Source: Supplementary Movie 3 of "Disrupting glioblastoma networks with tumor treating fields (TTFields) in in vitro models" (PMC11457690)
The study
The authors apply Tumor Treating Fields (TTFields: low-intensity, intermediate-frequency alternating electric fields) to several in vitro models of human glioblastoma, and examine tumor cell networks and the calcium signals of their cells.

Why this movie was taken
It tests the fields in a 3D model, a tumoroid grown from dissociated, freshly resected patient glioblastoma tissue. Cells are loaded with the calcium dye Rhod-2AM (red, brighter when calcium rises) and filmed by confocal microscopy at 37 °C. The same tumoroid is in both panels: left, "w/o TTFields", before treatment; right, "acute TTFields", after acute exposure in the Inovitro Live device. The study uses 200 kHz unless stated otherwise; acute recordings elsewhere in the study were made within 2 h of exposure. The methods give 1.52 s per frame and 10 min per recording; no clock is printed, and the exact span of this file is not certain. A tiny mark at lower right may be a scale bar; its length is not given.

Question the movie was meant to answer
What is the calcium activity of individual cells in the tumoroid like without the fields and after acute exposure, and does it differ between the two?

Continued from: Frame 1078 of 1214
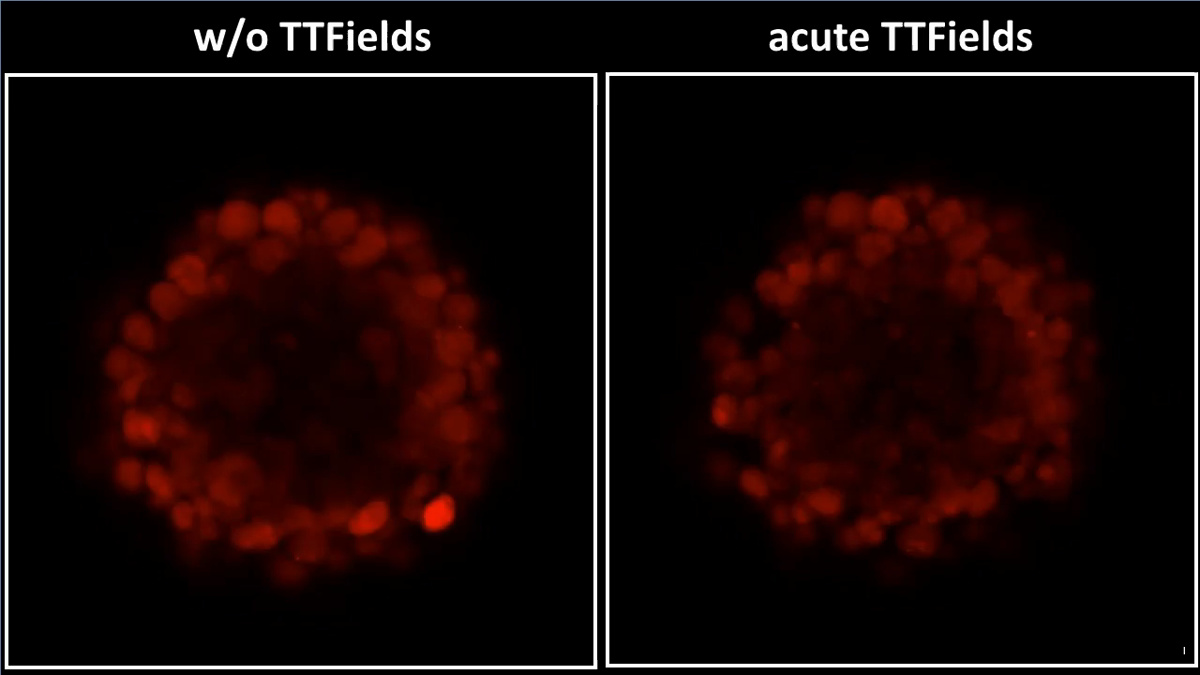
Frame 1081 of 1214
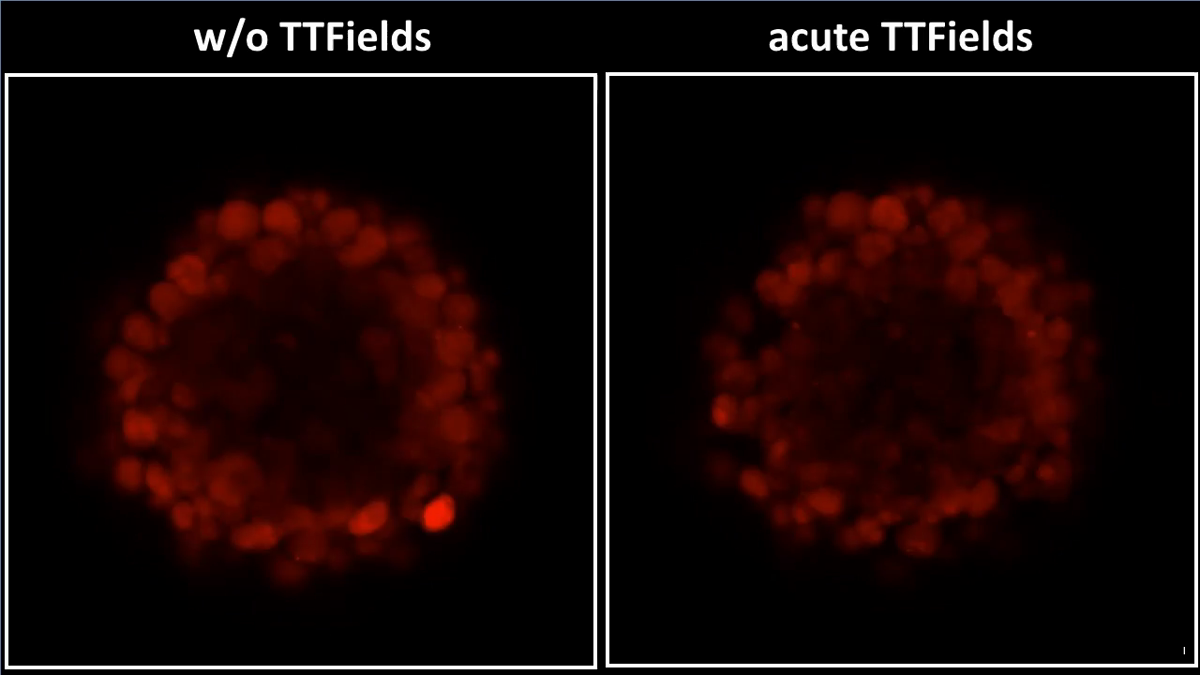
Before exposure, the left-flank cell that had just brightened is already starting to lose calcium: its Rhod-2 signal falls slightly, as expected once pumps remove calcium faster than stores or channels supply it. The cell on the right part of the bottom rim has flared but stays near its raised level, and the upper-left rim cell also changes little. Neither visibly recruits a neighbour, so these restarts remain local so far. The lower-right rim cell is still the brightest, which again fits prolonged calcium entry or release, or slow clearance.

This interval is only about 2 s, one to two acquisition steps. A relay as slow as those at the top rim would not have had time to show, so the lack of spread says little about coupling.

After exposure, no cell visibly changes, and the lower-right patch is in its pause; so short a stretch adds almost nothing to the contrast.

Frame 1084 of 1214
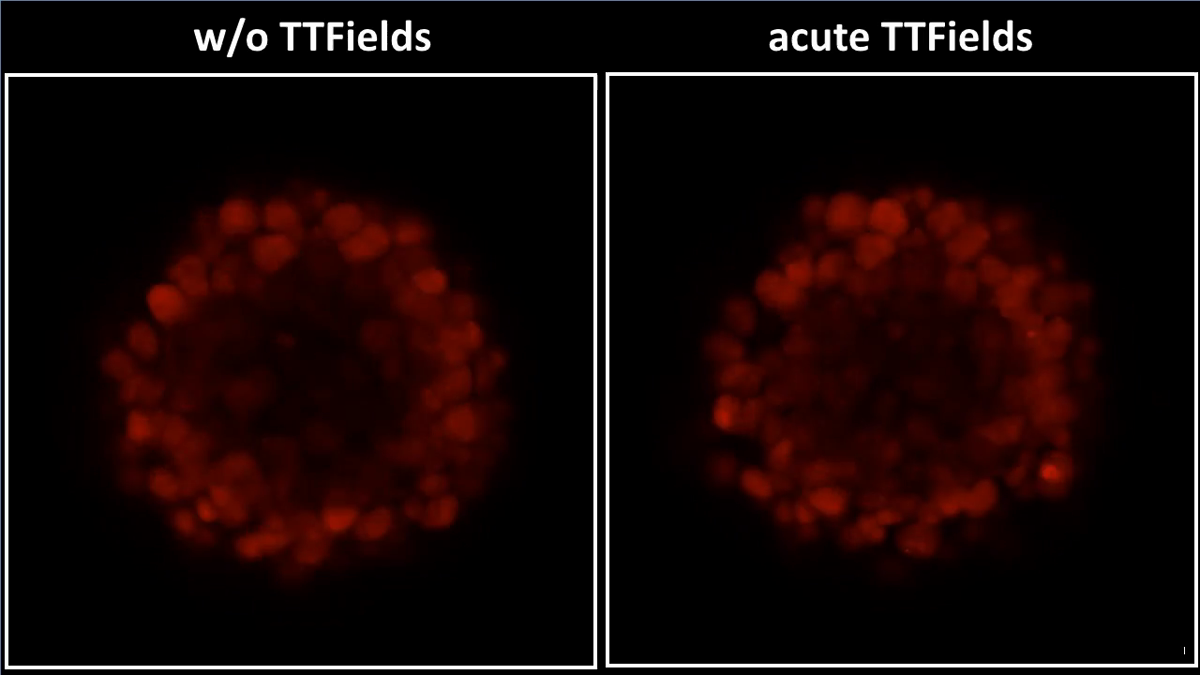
The tumoroid almost certainly did not make this change itself: the recordings probably jump back to an earlier time, so nothing here should be counted as calcium firing or clearance. Within about three movie frames the unexposed cells change position and outline all around the rim, far faster than packed cells can rearrange, and the lower-right rim cell abruptly loses its high Rhod-2 signal. The exposed tumoroid changes at the same moment: its edge cell regains the bright spot that had weakened, as in the early frames.

The comparison across the jump is still informative. The unexposed sphere had slowly moved, rearranged or shifted in focus during recording, so part of the lower-right cell's apparent sustained calcium, which I stressed earlier, could reflect that cell entering the focal plane. The exposed cells keep nearly the same layout, and their rim differs little apart from the bright spot, which fits a steadier, quieter tumoroid. The faster transients among unexposed cells remain convincing, because slow drift would not make individual cells flash and recover.

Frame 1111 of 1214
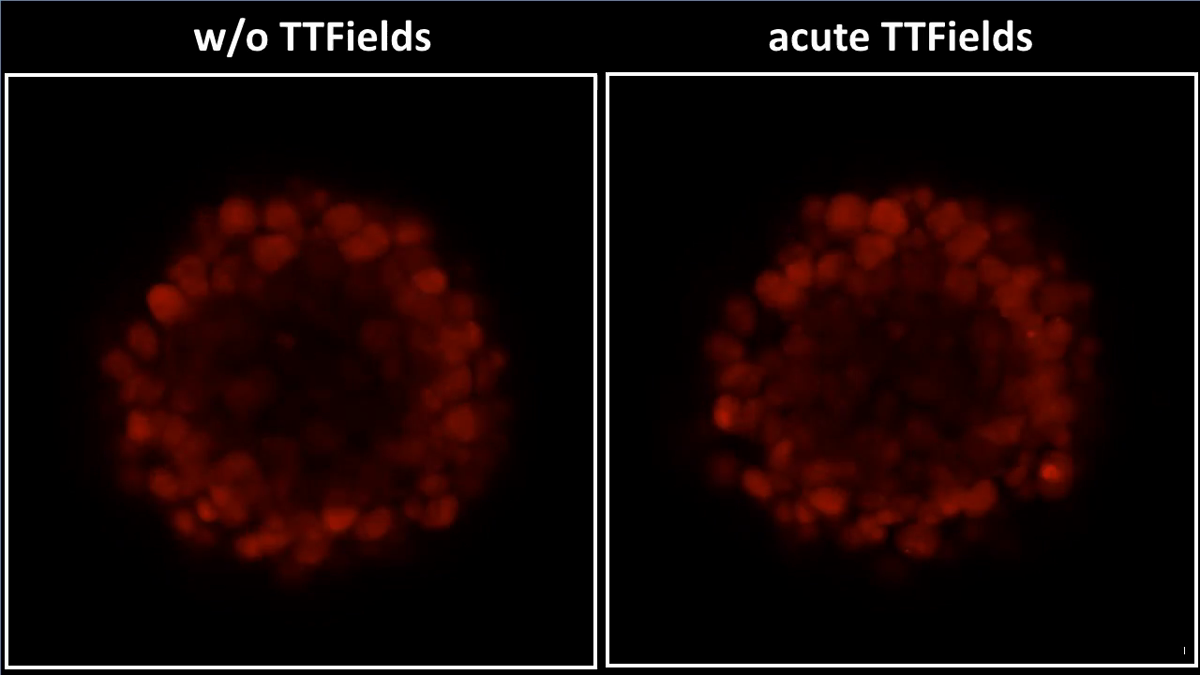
The picture no longer reports on the living tumoroid: after the jump both recordings appear to be held on a still from the start of the recording. Neither cell calcium nor even the usual frame-to-frame flicker of Rhod-2 changes, and flicker should persist in any live recording, including a silent one. The lack of firing here is therefore not a quiet stretch, and it says nothing about pumps, leaks or stores in balance.

The cells also hold their positions from the first frames, with the bright spot of the exposed edge cell at its early strength, so nothing relaxes and nothing fires. This interval should not be counted as a silent period or as evidence of a field effect in either tumoroid. The 10 min recording ended at the jump.

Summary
The tumoroid is a packed ball of patient glioblastoma cells with Rhod-2 signal mainly in its rim. The title card gives 10 min recordings at 20 times speed, so each movie frame is about 0.66 s, and unexposed transients mostly last 7 to 30 s at half-height. Before exposure, nearly every part of the rim fires. Three patterns recur: single-cell transients; slow handoffs at the upper-right rim (397, 514, 631, 844, 991); and abrupt bursts that raise about 5 to 20 percent of the cross-section within seconds, at the upper left (331, 1000), both flanks (just after 397), core (between 631 and 745, and just after 844), bottom (880) and lower right (1012). Some cells are rhythmic: one inner top-rim cell fires about every 80 s, and a left-flank cell with a deeper partner about every 44 s.

After exposure, the cells keep their layout and most stay steady. One patch at the lower-right inner rim fires seven times, every 82 to 95 s, through the whole recording (peaks within or near 295, 397, 514, 631 to 745, 844, 922, 1078). Its last three transients are lower and broader.

At 1084 the movie returns to its start and is then held still, so the final frames carry no new biology.

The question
The movie answers partly. Without fields, many cells fire, some rhythmically, and neighbours fire in sequence or together. Counting rises of at least 20 percent, about 170 events occur in 45 of 51 sampled sites. After acute exposure the same count gives 14 events in 2 of 65 sites, both in the one lower-right patch, plus a few rises of 10 to 15 percent elsewhere. No abrupt multicellular burst appears. Activity is therefore much sparser and less shared, but not abolished: a pacemaker-like site keeps its period.

The difference within this pair is clear, but its cause is not. One tumoroid, filmed second after exposure, cannot exclude time, dye change, light damage or a shifted focal plane. In other glioblastoma lines, acute TTFields raised resting calcium through Cav1.2 channels [PMC6356873], so fewer transients need not mean lower calcium, and this single-wavelength dye cannot tell. Sham-exposed tumoroids are needed.

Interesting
1. The exposed lower-right patch keeps a period of about 89 s while almost everything else is silent. In glioma networks, pacemaker-like cells relying on KCa3.1 drive their neighbours [PMC11269341]; here the rhythm may survive while its spread fails. Confidence is high for the rhythm, low for the mechanism. A KCa3.1 blocker, gap-junction dye transfer and washout would test it. The late weakening could be light damage or field effect.

2. Unexposed cells signal at two speeds: 20 to 30 s or more between cells at the top rim, where the outer cell led its clockwise neighbour four times out of four, but within about 2 s in the bursts. Cultured astrocytes also show fast gap-junction and slower ATP components [PMC5640625], though their waves are faster than this relay. Confidence is moderate for timing, low for mechanism. Faster imaging with gap-junction or purinergic blockers would test it.

3. An unexposed lower-right rim cell brightens slowly from about 600, with its steepest rise between about 950 and 1020, and never recovers. Prolonged calcium entry, early damage or movement into focus could explain it. Confidence is low. Volumetric ratiometric imaging with a death marker would separate these.

